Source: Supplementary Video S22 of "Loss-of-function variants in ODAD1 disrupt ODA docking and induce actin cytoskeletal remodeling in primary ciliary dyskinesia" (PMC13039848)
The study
Primary ciliary dyskinesia is an inherited disease of motile cilia. ODAD1 encodes part of the complex that docks outer dynein arms, the motors that drive ciliary beating, onto the ciliary microtubules. The authors study nasal epithelial cells from patients with ODAD1 variants, as fresh brushings, air-liquid interface cultures and organoids.

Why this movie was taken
It belongs to a gene-delivery test. Basal cells from a patient with the splice-site variant c.-41-2A>C were transduced with a lentivirus carrying wild-type ODAD1, then grown into apical-out airway organoids, whose ciliated surface faces the medium. Organoids were analysed on day 14 of differentiation. Video S21 is the matching organoid without lentivirus. This is a single-panel, label-free, greyscale high-speed recording; the methods give differential interference contrast, a 60x objective, 37 °C and 255 frames per second. No clock is printed, and it is not stated whether the file keeps every recorded frame. Scale bar 20 µm.

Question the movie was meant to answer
Do the cilia on the surface of this organoid move, and if so, how?

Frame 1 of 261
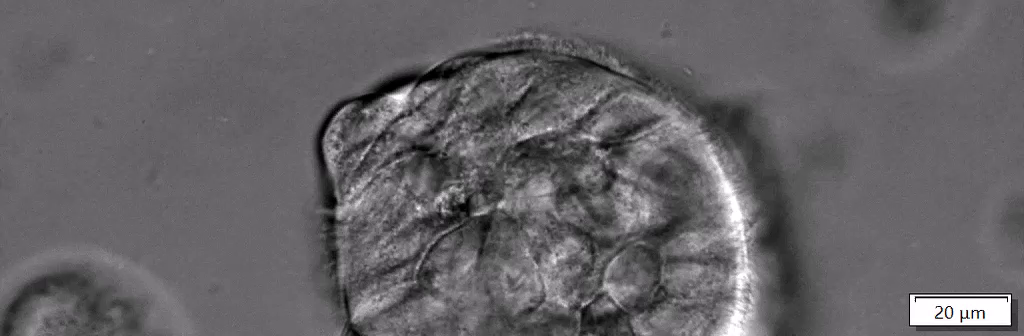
This organoid is a small ball of a patient's airway epithelium turned inside out, so its multiciliated cells point their cilia into the medium instead of an enclosed lumen. Each such cell normally carries hundreds of cilia. Outer dynein arms, anchored along the doublet microtubules by the docking complex that includes ODAD1, supply much of the power for the beat, while inner arms mainly shape the bend. In other work, losing ODAD1 strips away the outer arms and leaves cilia largely immotile or barely flickering, although they still assemble. The test here is whether wild-type ODAD1, delivered to basal cells and inherited by their ciliated descendants, gives cilia that move.

The cells have differentiated and built cilia: a dense fringe, roughly 5 µm tall, stands on the right flank beyond the bright apical border, and another covers the top. The upper-left shoulder looks bare, so probably non-ciliated cells lie there, with sparse short projections below it. Cell boundaries and rounded profiles fill the interior, suggesting an intact, compact epithelium. A single frame cannot show beating; the differing tilts of the cilia fit either a beat caught mid-stroke or static, disordered cilia. Without a label, it is also unknown which cells carry the transgene.

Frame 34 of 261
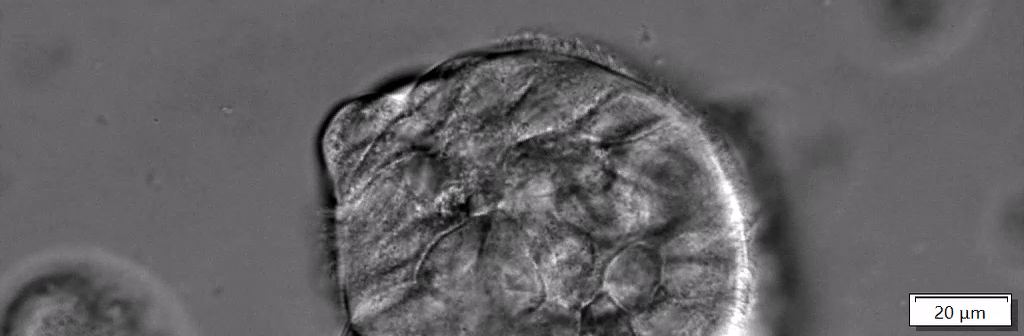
The cilia on this organoid beat repeatedly. Postures recur about every three frames over the top, every five high on the right flank and every six lower down, while the cells beneath stay in place. The uppermost projection on the left flank also sways, about every four frames, so it is a motile cilium or small bundle. These different rhythms suggest that neighbouring cells beat at their own pace rather than as one wave. Among the rounded cells near the centre, two fine prongs open and close every five frames, probably cilia facing an internal cavity or seen from another side of the organoid.

At 255 frames per second such repeats would mean 43 to 85 Hz, several times the roughly 9 Hz of healthy nasal spheroids (PMC5364668). The file therefore almost certainly omits recorded frames, and true rates cannot be read. Two particles just outside the cilia, over the top and by the right shoulder, drift about 4 and 6 µm toward the bare shoulder, which fits cilia-driven flow, although passive current is possible. Outer-arm restoration cannot be read from this view.

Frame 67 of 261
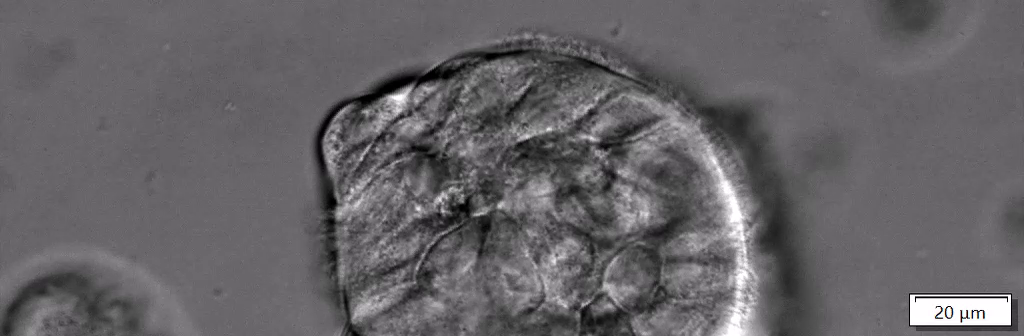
The cilia keep beating, and they appear to be moving fluid. The particle over the top fringe travels nearly 7 µm and the second, nearer the right shoulder, nearly 4 µm, both toward the bare shoulder as before, while specks farther from the organoid shift by only about 1 µm or less. That contrast weakens the passive-current explanation and favours flow driven locally by cilia. Their speed in µm per second is unknown, because the file seems to omit recorded frames.

High on the right flank the shafts pass six or seven times between mottled and separate, outward-spread postures; the top fringe cycles about ten times. The uppermost left-flank projection keeps swaying every four frames or so, whereas those below it barely move. Net transport requires an asymmetric stroke with some shared direction among cilia, so the motion is probably more than aimless flickering. Whether ODAD1 delivery accounts for it depends on the untransduced organoid.

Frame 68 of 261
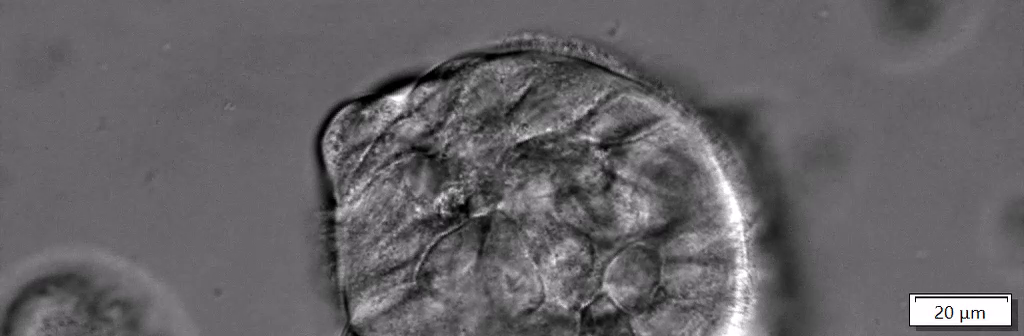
The beating cilia change posture plainly within a single frame. Low on the right flank a fine shaft arches out beyond a fringe that was rounded and closed just before, and higher up the dark mottling between shafts is redrawn. With postures recurring every three to six frames, one frame is roughly a sixth to a third of a beat, so a step of this size is what continuous beating should give.

The organoid itself also begins to move. Its bare-shoulder side shifts by about 0.1 µm, while the right flank hardly moves and a second, out-of-focus organoid nearby stays still. That argues against a shift of the whole field and suggests a push or tug on this organoid, whose source cannot be seen. The slanted tuft on the right flank keeps its angle. The particles' movement over one frame is too small to test the flow.

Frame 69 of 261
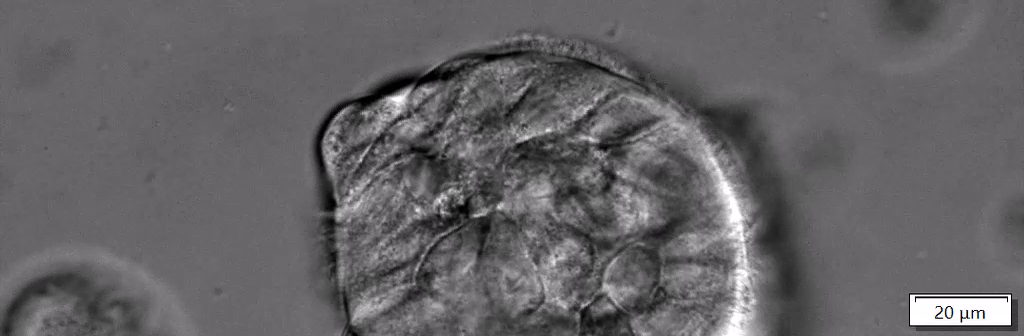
The organoid keeps rocking while its cilia beat. The bare shoulder has now moved roughly 0.3 µm from rest, the right flank very little, and the displacement grades smoothly between them. That is the pattern of a small, rigid turn about a point near the lower right flank, a fraction of a degree, rather than of cells contracting in one place. The neighbouring organoid again stays still, so the cause acts on this one, but it is not visible.

The cilia change posture as much as in any other step. Low on the right flank, shafts now loop outward at the upper edge of the patch, and higher up the mottling shifts again. The uppermost left-flank projection, diffuse one frame earlier, stands out as a single straight shaft, one position in its four-frame sway. The slanted tuft keeps its angle, so it moves far less than its neighbours.

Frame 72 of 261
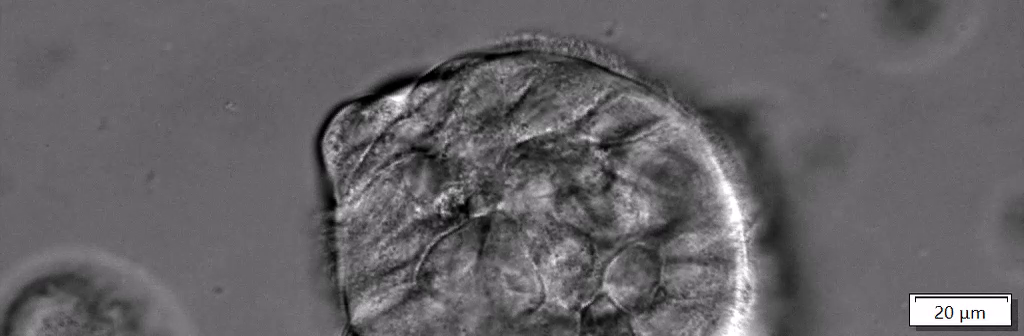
The organoid reaches the end of its rock and starts to swing back. The bare shoulder peaks about 0.4 µm from rest one frame in, then recovers nearly half of that by the end, while the right flank stays almost fixed. Such a return suggests that the organoid is held elastically, perhaps by contact with its support or with cells outside the field.

Its cilia beat throughout, and neighbouring patches are out of step. Low on the right flank, outward loops give way to haze, then to a rounded arch, then to steeper shafts, about half a beat at that patch's six-frame rhythm. Higher up, the fringe goes through mottled and finer postures at its own five-frame pace. Unequal periods cannot form a single steady metachronal wave, so coordination across these patches is probably poor. The uppermost left-flank projection blurs and re-forms in its sway. The particle nearer the right shoulder moves about 1 µm toward the bare shoulder, the one over the top less than half that.

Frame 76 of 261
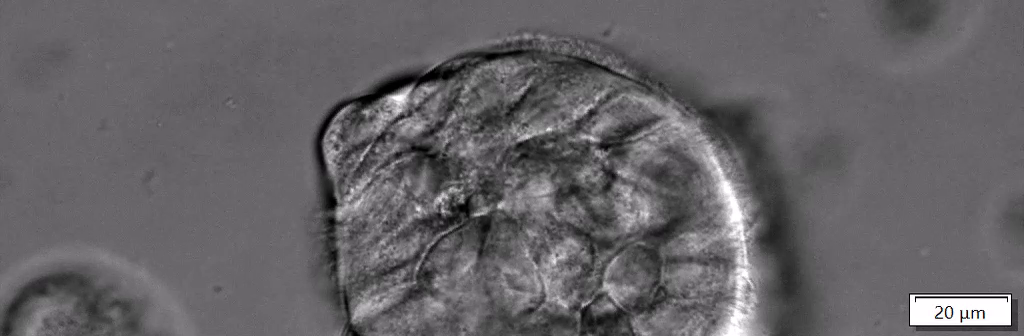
The right-flank cilia continue to beat while the organoid settles back. Low on that flank, hazy shafts sweep into long arches that reach well beyond the apical border, then draw in to a slanted bundle, most of one beat at the patch's six-frame rhythm. The fringe higher up passes through separate shafts to a finer texture, close to a full five-frame cycle. Such large arcs show shafts bending through a wide angle, not merely trembling, although single cilia cannot be followed through a whole stroke.

The bare shoulder recovers most of its remaining displacement, with no lasting change in the epithelium. On the left flank the uppermost projection sways through about one cycle, while those below only fade and sharpen. The slanted tuft keeps its angle. Both particles move about 1 µm or less, mainly toward the bare shoulder, which is consistent with continuing flow.

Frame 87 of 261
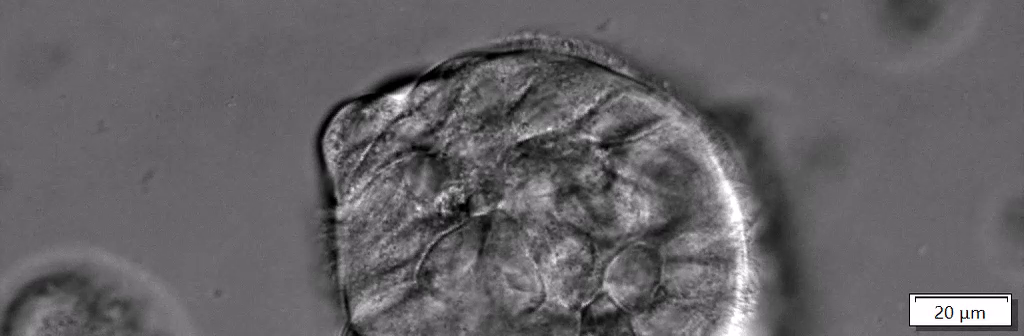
The right-flank cilia complete about two beats, but to different degrees in neighbouring patches. High on the flank the fringe alternates between a grainy, arched outline and separate outward shafts about every five frames; low on the flank the arches repeat more slowly. Between them, one slanted tuft keeps nearly the same angle throughout. Two neighbouring cycles are long enough for a normally beating tuft to change angle plainly, so it is probably stiff or of very low amplitude, although motion along the line of sight remains possible. Such unevenness could reflect variable ODAD1 delivery between cells, but no label tests this.

The particle over the top fringe moves about 1.5 µm, now partly away from the surface, and the second particle, approaching over the right shoulder, about 2 µm toward the bare shoulder. Fluid therefore keeps moving along the ciliated surface. The uppermost left-flank projection continues its four-frame sway; those below do not clearly swing.

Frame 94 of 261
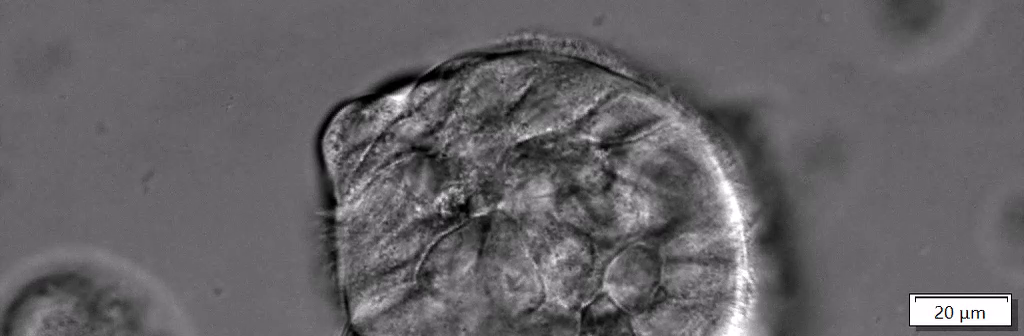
The right-flank cilia go on beating unevenly, and one tuft looks increasingly stiff. High on the flank the fringe passes through more than one five-frame cycle, its shafts losing definition and standing out again beneath an arched rim of tips; the patch below the tuft runs through about one of its slower cycles. The slanted tuft between them again holds its angle, making three or four neighbouring beats without a visible swing. A pause between strokes is therefore unlikely; very low amplitude or movement along the line of sight remain possible, and whether its cell lacks the transgene is unknown.

The two particles now move differently. The one farther out over the top travels about 1.4 µm, mostly away from the surface, while the one closer to the tips moves nearly 2 µm toward the bare shoulder. Flow thus follows the surface near the cilia and turns outward farther away. The uppermost left-flank projection keeps swaying.

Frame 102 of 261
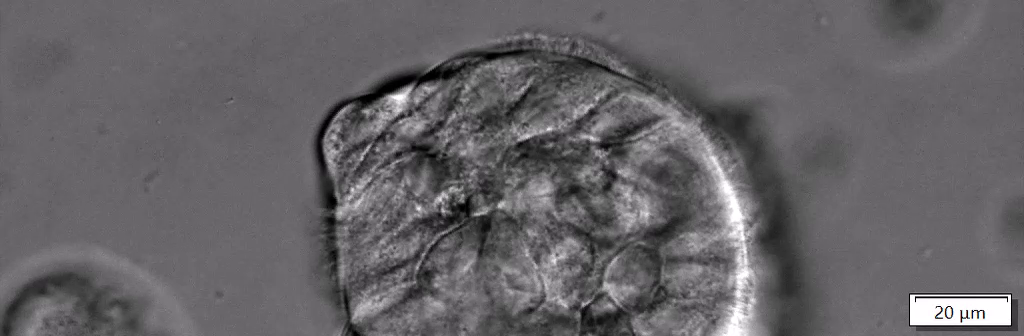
The right-flank cilia keep beating patchily, and their postures recur. High on the flank the fringe opens into separate, outward-pointing shafts and closes into a grainier, arched outline about every five frames, and below the tuft the arched shafts return after about six. This recurrence fits repeated dynein-driven bending rather than one-off displacement. Stroke direction still cannot be read, because shafts cross the focal plane. The slanted tuft softens and sharpens but keeps its angle through several beats of its neighbours, so its cilia are probably stiff or low in amplitude, unless they move along the line of sight.

The particle over the top moves about 1 µm straight outward, with no progress toward the bare shoulder, while the second, nearer the tips, advances between 1.5 and 2 µm along the surface toward it. Transport near the cilia has therefore not stopped; the outer particle has probably been carried out of the fastest layer. The uppermost left-flank projection still sways about every four frames.

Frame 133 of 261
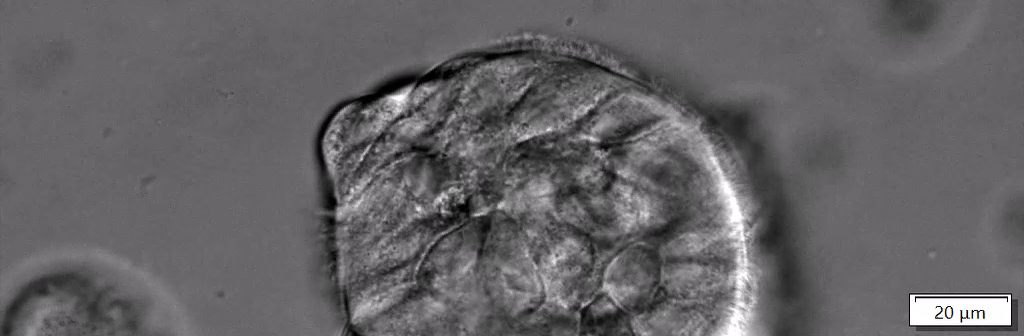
The cilia keep beating, and they carry a particle right past their tips. The second particle skims the top fringe and travels nearly 10 µm toward the bare shoulder, ending just beyond the fringe. The particle that had been over the top drifts another 2 µm or so straight outward and fades. Close to the tips, transport is thus faster and along the surface; farther out it turns away. Distant specks shift only 1–2 µm or less, in differing directions, so local, cilia-driven flow remains the best explanation.

The top fringe runs through about ten cycles meanwhile, the high right flank about six and the low right patch about five, so transport draws on many beats that are not in step. The slanted tuft keeps its angle, again suggesting stiffness, low amplitude or bending along the line of sight. The uppermost left-flank projection sways seven or eight times; those below it show little swing.

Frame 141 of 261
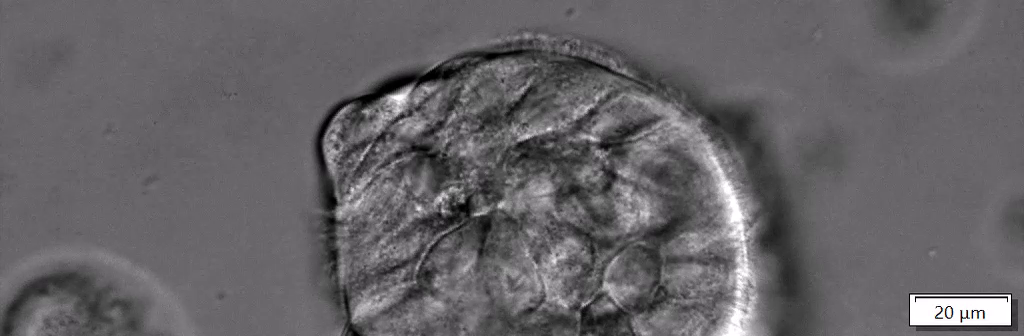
The beating cilia stir the nearby fluid in more than one direction. The particle that has just crossed the top fringe now moves about 2 µm almost straight away from the tips, with little progress toward the bare shoulder, while distant specks barely shift. The earlier particle also turned outward over this side of the fringe, so flow probably leaves the surface where the ciliated fringe gives way to the bare shoulder, as expected when driven fluid runs out of cilia. Two particles seen in one plane cannot show the whole pattern.

High on the right flank the fringe passes through between one and two five-frame cycles, its shafts clearing and blurring beneath a largely preserved arched rim. The slanted tuft below fades and sharpens but keeps its angle, again suggesting restricted bending or motion along the line of sight. The uppermost left-flank projection sways through about two cycles.

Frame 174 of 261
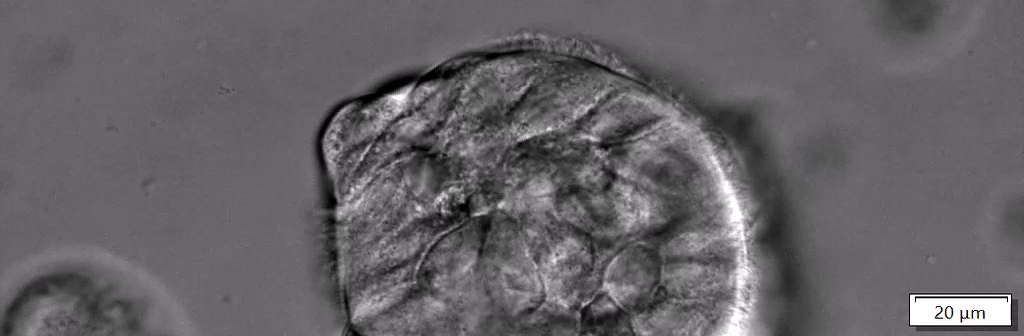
The right-flank cilia show a rhythmic beat. High on the flank the fringe moves between a mottled, closed arch and separate, outward-spread shafts about every five frames, some six times here, and low on the flank arched shafts rise and fold about every six. The top fringe repeats in about three frames and the uppermost left-flank projection in about four. The paired prongs among the central cells are the most regular of all, opening and closing every five frames. Such steady repeats fit dyneins driving bending cycles rather than random flicker; they do not show that outer arms are restored. The differing periods mean that cells are not locked to one rhythm.

The slanted tuft shows no matching repeat and keeps its angle, so it is probably nearly immotile or bends along the line of sight. The particle that crossed the top fringe continues outward and leaves the field. Another, well outside the right shoulder, drifts about 2 µm inward toward the ciliated surface, as if drawn into the flow.

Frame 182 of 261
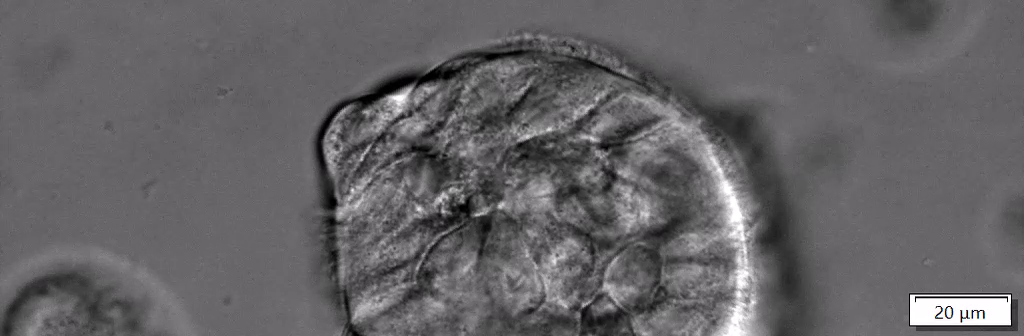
The right-flank cilia keep beating. High on the flank the fringe opens into fine, separate shafts, closes to a mottled arch and moves on within about five frames, so this interval holds between one and two beats; the patch below the slanted tuft completes rather more than one. The same five-frame repeat runs through the earlier part of the movie. If every recorded frame were kept it would mean about 50 Hz, too fast for human airway cilia, so the file must omit frames and the true rate cannot be read from it alone.

The slanted tuft keeps its angle, still fitting very low amplitude or motion along the line of sight. The apical border stays fixed, and the uppermost left-flank projection sways through about two cycles while those below stay put. The particle outside the right shoulder moves about 1 µm closer, so fluid is probably still being drawn toward the ciliated surface.

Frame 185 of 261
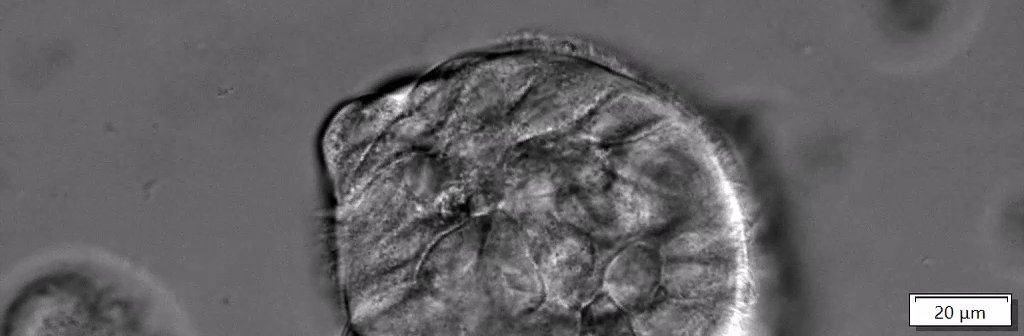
Even this short step carries the cilia through much of a beat. Along the top, where postures recur about every three frames, the fringe goes from a raised band to a more bristly outline with separate tips standing out, and has had time for roughly one cycle. High on the right flank, fine outward shafts lose definition and then stand out again over a slightly longer stretch, a little over half of that patch's five-frame cycle. Shafts leaving the focal plane probably contribute to the changes in sharpness.

The top and the flank thus beat at clearly different rates on the same organoid, so their cells are not entrained to each other. The slanted tuft keeps its angle and the apical border stays fixed. The uppermost left-flank projection covers most of one sway, while the lower ones do not visibly swing. The particle outside the right shoulder edges about half a micrometre closer.

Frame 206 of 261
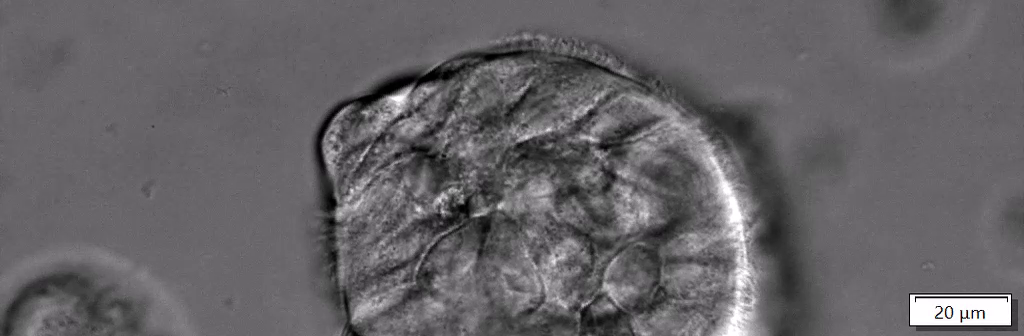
The right-flank cilia complete about four beats. High on the flank, separate outward-pointing shafts give way to a darker, grainier arch and return roughly every five frames, beneath a thin rim set by the tips. At the shoulder between the top and the right flank, fine projections repeatedly flare outward and fold back. The uppermost left-flank projection sways about five times, and the slanted tuft still keeps its angle.

Flow near the cilia can be followed again. A particle outside the right shoulder moves about 2 µm obliquely inward, and late in the interval another becomes visible close to the tips there. In the last frame the organoid rocks a second time: its bare shoulder jumps about 0.2 µm while the right flank hardly moves, the same pattern as the earlier rock at about half the size. Its suddenness suggests an outside push or tug rather than the steady force of beating cilia, but the cause is not visible.

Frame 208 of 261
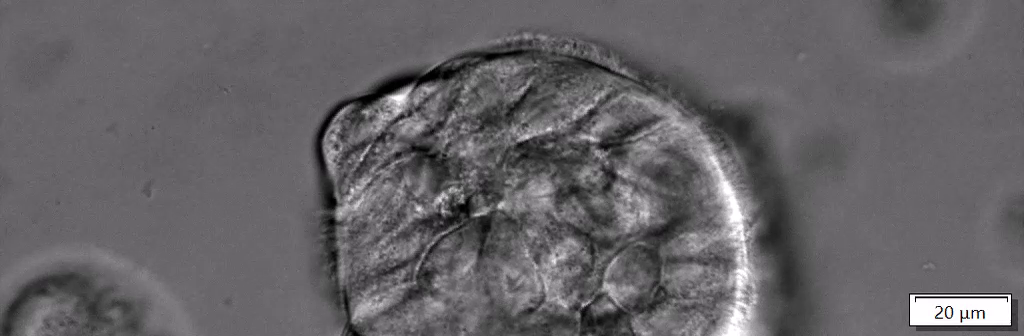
The right-flank cilia move through part of their beat in two frames. High on the flank the thin arched rim set by the ciliary tips stays in place, while the shafts beneath it go from spotted to lighter, then to finer slanted streaks, a little under half of that patch's five-frame cycle. Low on the flank, arched shafts draw into a tighter fringe, about a third of its cycle. Shafts under a nearly constant outline could be bending at different phases or crossing the focal plane, so no stroke direction can be read.

The organoid swings back from its second rock, recovering about half of the small displacement at the bare shoulder. Two recoils in the same direction suggest that something holds it elastically. The slanted tuft keeps its angle, which still fits low amplitude or movement along the line of sight. The uppermost left-flank projection passes through half a sway.

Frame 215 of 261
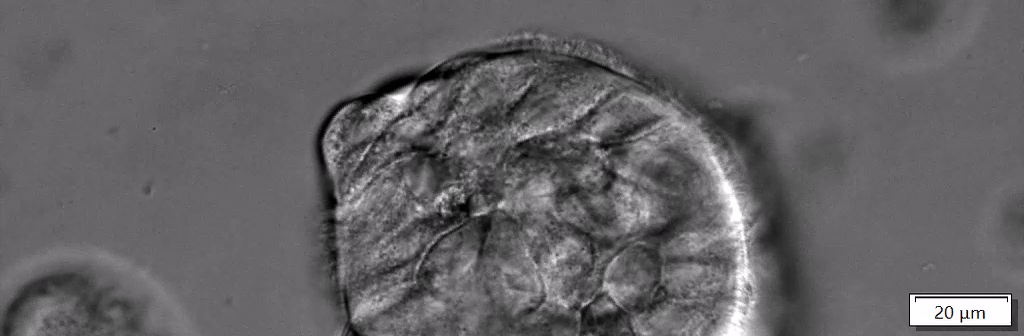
The right-flank cilia complete rather more than one beat, with neighbouring patches out of step. High on the flank, shafts beneath the arched rim go from dark and mottled to finer streaks and back within about five frames, while the rim barely moves. Below the slanted tuft, shafts swing from a slanted bundle into a hooked, then a broadly curved arch before losing definition, one cycle of about six frames. These are wide bends, so this patch is far from immotile even though single strokes cannot be traced from start to finish.

The slanted tuft varies in sharpness but keeps its angle, still suggesting low amplitude or motion along the line of sight. The organoid finishes settling back from its rock. The particle close to the tips at the right shoulder creeps just under 1 µm toward the top, the direction taken by earlier particles. The uppermost left-flank projection sways nearly twice.

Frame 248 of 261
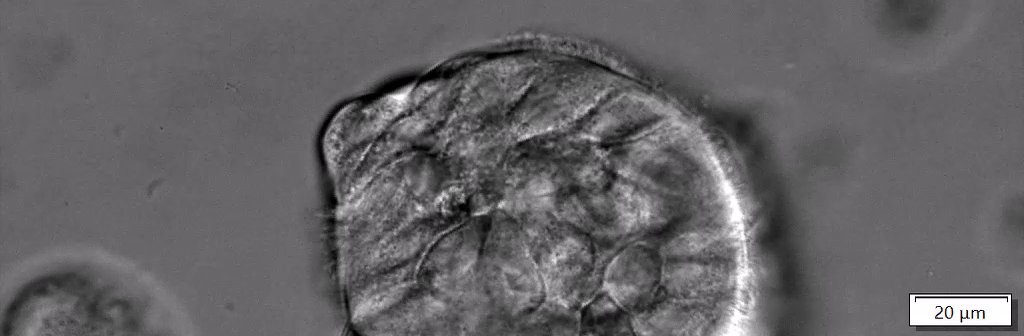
The right-flank cilia keep their rhythm. High on the flank, postures recur about every five frames, six or seven times in this interval, and the patch below the slanted tuft repeats about every six. The top fringe still cycles in about three frames and the uppermost left-flank projection in about four. Each patch has held its own rhythm since the start of the movie, so the differences are stable features of the cells rather than passing slips in coordination. Neither full stroke amplitude nor restored outer arms can be read from them.

The particle at the right-shoulder tips moves about 3 µm toward the top, and another farther out moves about 3 µm inward toward the ciliated shoulder. Fluid thus seems to be drawn in over the right shoulder and carried along the surface. The slanted tuft keeps its angle. A speck well beyond the left flank drifts about 2 µm toward the organoid, too isolated to assign to ciliary flow.

